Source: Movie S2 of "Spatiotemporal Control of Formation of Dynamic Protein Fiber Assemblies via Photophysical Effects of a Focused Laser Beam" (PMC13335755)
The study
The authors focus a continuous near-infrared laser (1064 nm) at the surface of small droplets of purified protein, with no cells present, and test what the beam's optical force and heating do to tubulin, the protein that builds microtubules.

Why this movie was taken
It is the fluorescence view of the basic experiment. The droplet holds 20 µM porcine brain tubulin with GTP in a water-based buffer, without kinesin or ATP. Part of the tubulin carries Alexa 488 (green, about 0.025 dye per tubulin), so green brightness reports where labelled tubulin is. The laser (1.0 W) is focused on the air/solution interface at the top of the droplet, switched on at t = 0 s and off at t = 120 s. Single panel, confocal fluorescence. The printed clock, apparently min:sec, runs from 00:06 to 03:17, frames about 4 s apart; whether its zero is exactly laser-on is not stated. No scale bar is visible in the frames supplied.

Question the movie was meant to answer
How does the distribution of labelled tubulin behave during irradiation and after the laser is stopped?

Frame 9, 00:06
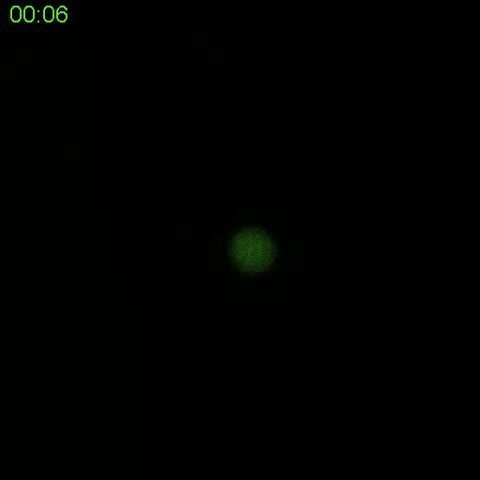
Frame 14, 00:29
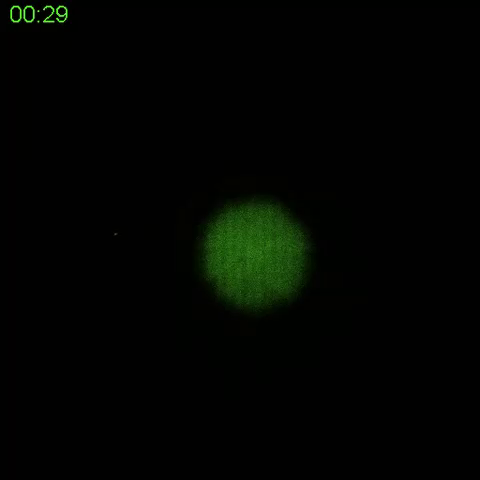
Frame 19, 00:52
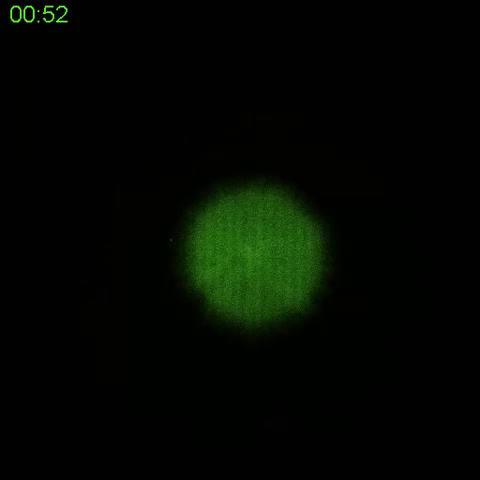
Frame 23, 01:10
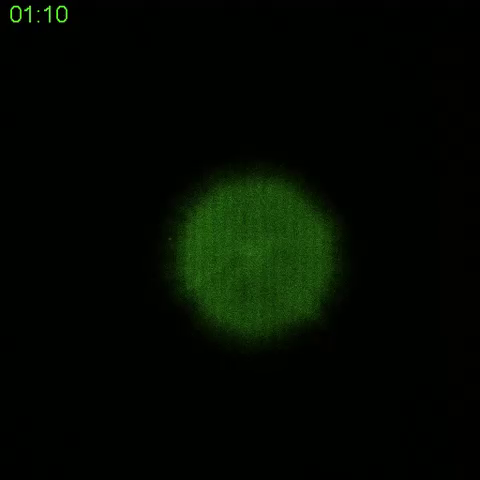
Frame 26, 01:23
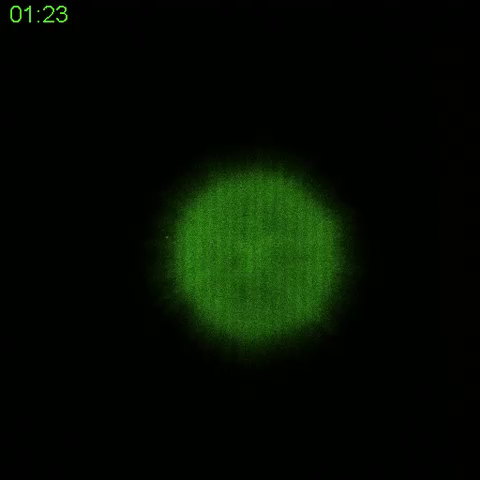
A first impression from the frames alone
The disc's diameter follows one square-root-of-time law from laser-on to laser-off, with no lag and no plateau. Seen (rough reading of the contact sheets): the diameter rises about 4.3-fold from 00:06 to 02:00, and the square root of the time ratio predicts about 4.5. Diameter squared is close to a straight line in time that extrapolates to about clock zero. The doubling between 00:01 and 00:06 recorded in my notes fits the same line. The notes called growth steady and later 'slowing', but both are the same law. Established: parabolic growth is typical of a front fed by diffusion. Constant supply into a layer of fixed thickness gives the same curve, and so does a paraboloid surface rising at constant speed through the section. Inference: there is no nucleation lag, unlike bulk polymerisation at tens of micromolar tubulin, and no fixed boundary set by the beam or the heated spot. Supply, rather than beam size, would then set the disc radius. This law could give an effective diffusivity that separates transport of heat, dimers or assembled material.

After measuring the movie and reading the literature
Laser-grown microtubule disc widens as root of time
In three of three measurable laser runs in water the tubulin disc's area grew roughly in proportion to time, with no plateau; the authors already plot a near-straight area curve, and marks inside two discs moved less than they would if material were pushed out from the centre.

What limits growth is untested: there is no calibrated z-stack, flow map or concentration series in these files. What is established is the growth curve, and, less firmly, where material is not being added.

A near-infrared beam at the top of a tubulin droplet grows a disc of radial microtubules. The screen is blank before the laser and a spot is present about 2 s after clock zero. Squared radius is linear in time (r2 0.9987-0.9997); exponents are 0.47-0.51 for the 50% and 20% edges, down to 0.43 for the steepest gradient, with no plateau. Roughly root-time growth appears in 3 of 3 measurable independent runs in water: this run (transmission 0.48), a separate crossed-Nicols run (0.42-0.53) and 0.2 uM tubulin (0.46-0.58, depending on fit start).

The same curve would arise from steady supply at the centre, so I tracked interior marks. In S1 they move 1-2 px where central feeding predicts 7-15 px (8 of 8 tests; 122 of 136 windows move at most half), and the method recovers imposed motion in 131 of 136 windows. In the independent S4 run 16 of 16 medians fall below central feeding, but its outer marks fit uniform stretching nearly as well. In S2 fluorescence the test is inconclusive, with one of 8 medians matching central feeding. A single speck travels inwards to the rim, sticks and is overtaken, moving 12 px out while the edges move 25-31 px. Together these make growth mainly at the edge likely (about 70%), not proven.

A dome crossing the focal section is unlikely as main cause because unsectioned views agree, but the released cap is wider edge-on than the disc. Slow warming is not the pacemaker for the whole curve: the paper's temperature trace flattens after about 15-20 s, at 0.1 W. A steady temperature profile that slows distant tips remains open, as does delivery by flow.

The law is not general. In mostly deuterated water the paper's points accelerate, area going roughly as t^1.8; at lower power spots come later and smaller. 'No nucleation lag' applies to 1 W, within a few seconds.

The central finding is not new. Fig. S1 already plots mean area as a nearly straight line in time without plateau, and the text says formation takes seconds and far exceeds the focus. The law's name, its exponent in three runs and the interior-motion test are what remain. Fig. S1's absolute areas exceed this movie's about 2-2.7 fold, unexplained. The nearest other paper opened, on evaporating tubulin droplets, reports linear diameter growth rates, not root-time.

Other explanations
1. Central supply pushing a fixed-thickness layer outwards: 7%. Same curve, but contradicted by S1 (8 of 8) and S4 (16 of 16 medians below prediction), not by all S2 windows. Crossed-Nicols intensity at fixed radius rises as t^0.76, against a layer of fixed thickness and order, though display gamma is unknown.
2. Uniform stretching or swelling of the whole cap: 13%. S4 outer marks fit it; S1 medians are below it in 8 of 8 tests and the speck moved 12 px against 28 px.
3. Dome passing through the focal section as main cause: 10%. For: umbrella-shaped cap wider edge-on than the disc. Against: unsectioned transmission and crossed-Nicols views give similar exponents. Untestable directly without z-stacks.
4. Rim growth limited by reaction in a temperature profile falling outwards: 25%. It fits power and D2O dependence. Fig. S3 shows average temperature rising over about 15-20 s at 0.1 W then flat, while the disc keeps its law to 120 s, so slow warming does not pace the whole curve; its spatial map is too coarse and noisy to test the profile.
5. Threshold, gain or display artefact: under 5%; relative thresholds, three contrast modes and a separate run agree.

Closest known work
Nearest, opened: PMC13335755 (source). Same experiment; Fig. S1 holds the near-linear area curve. Left as new: naming and fitting the root-time law across three runs, and interior marks lagging a central-source prediction.
PMC7147791 (opened at passages): radially aligned tubulin spherulites in heated evaporating droplets; same radial order and Maltese cross; differs in having growth rates from the steep linear part of diameter curves (about 0.6 um/s at 37 C), patterns after 10 min, no laser.
Not opened, abstracts only: PMC5207775 (asters as travelling waves), PMC9464242 (laser-trapped gold particles assembling outside the focus), PMC11358948 (polymer spherulites slowing through composition change at the front). Kudo et al. (the paper's ref 28) was not read. Parabolic growth of a supply-limited front is textbook knowledge.

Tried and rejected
Fixed-threshold areas were replaced by plateau-relative edges. S3 before 15 s has too little birefringence to fit. S5 exponents depend on the starting frame. S7 is unusable. Total fluorescence is not monotonic and was not used as mass. Interior matching in S2 fluorescence was tried and is inconclusive (85 of 136 windows, one contrary median). The control outside the S1 disc gave median shifts of +1 and -1 px over all windows. Fixed image patterns could bias matching towards zero; the synthetic test does not fully exclude this. An effective diffusivity was not derived: supersaturation, density, temperature, cap shape and flow are unknown.

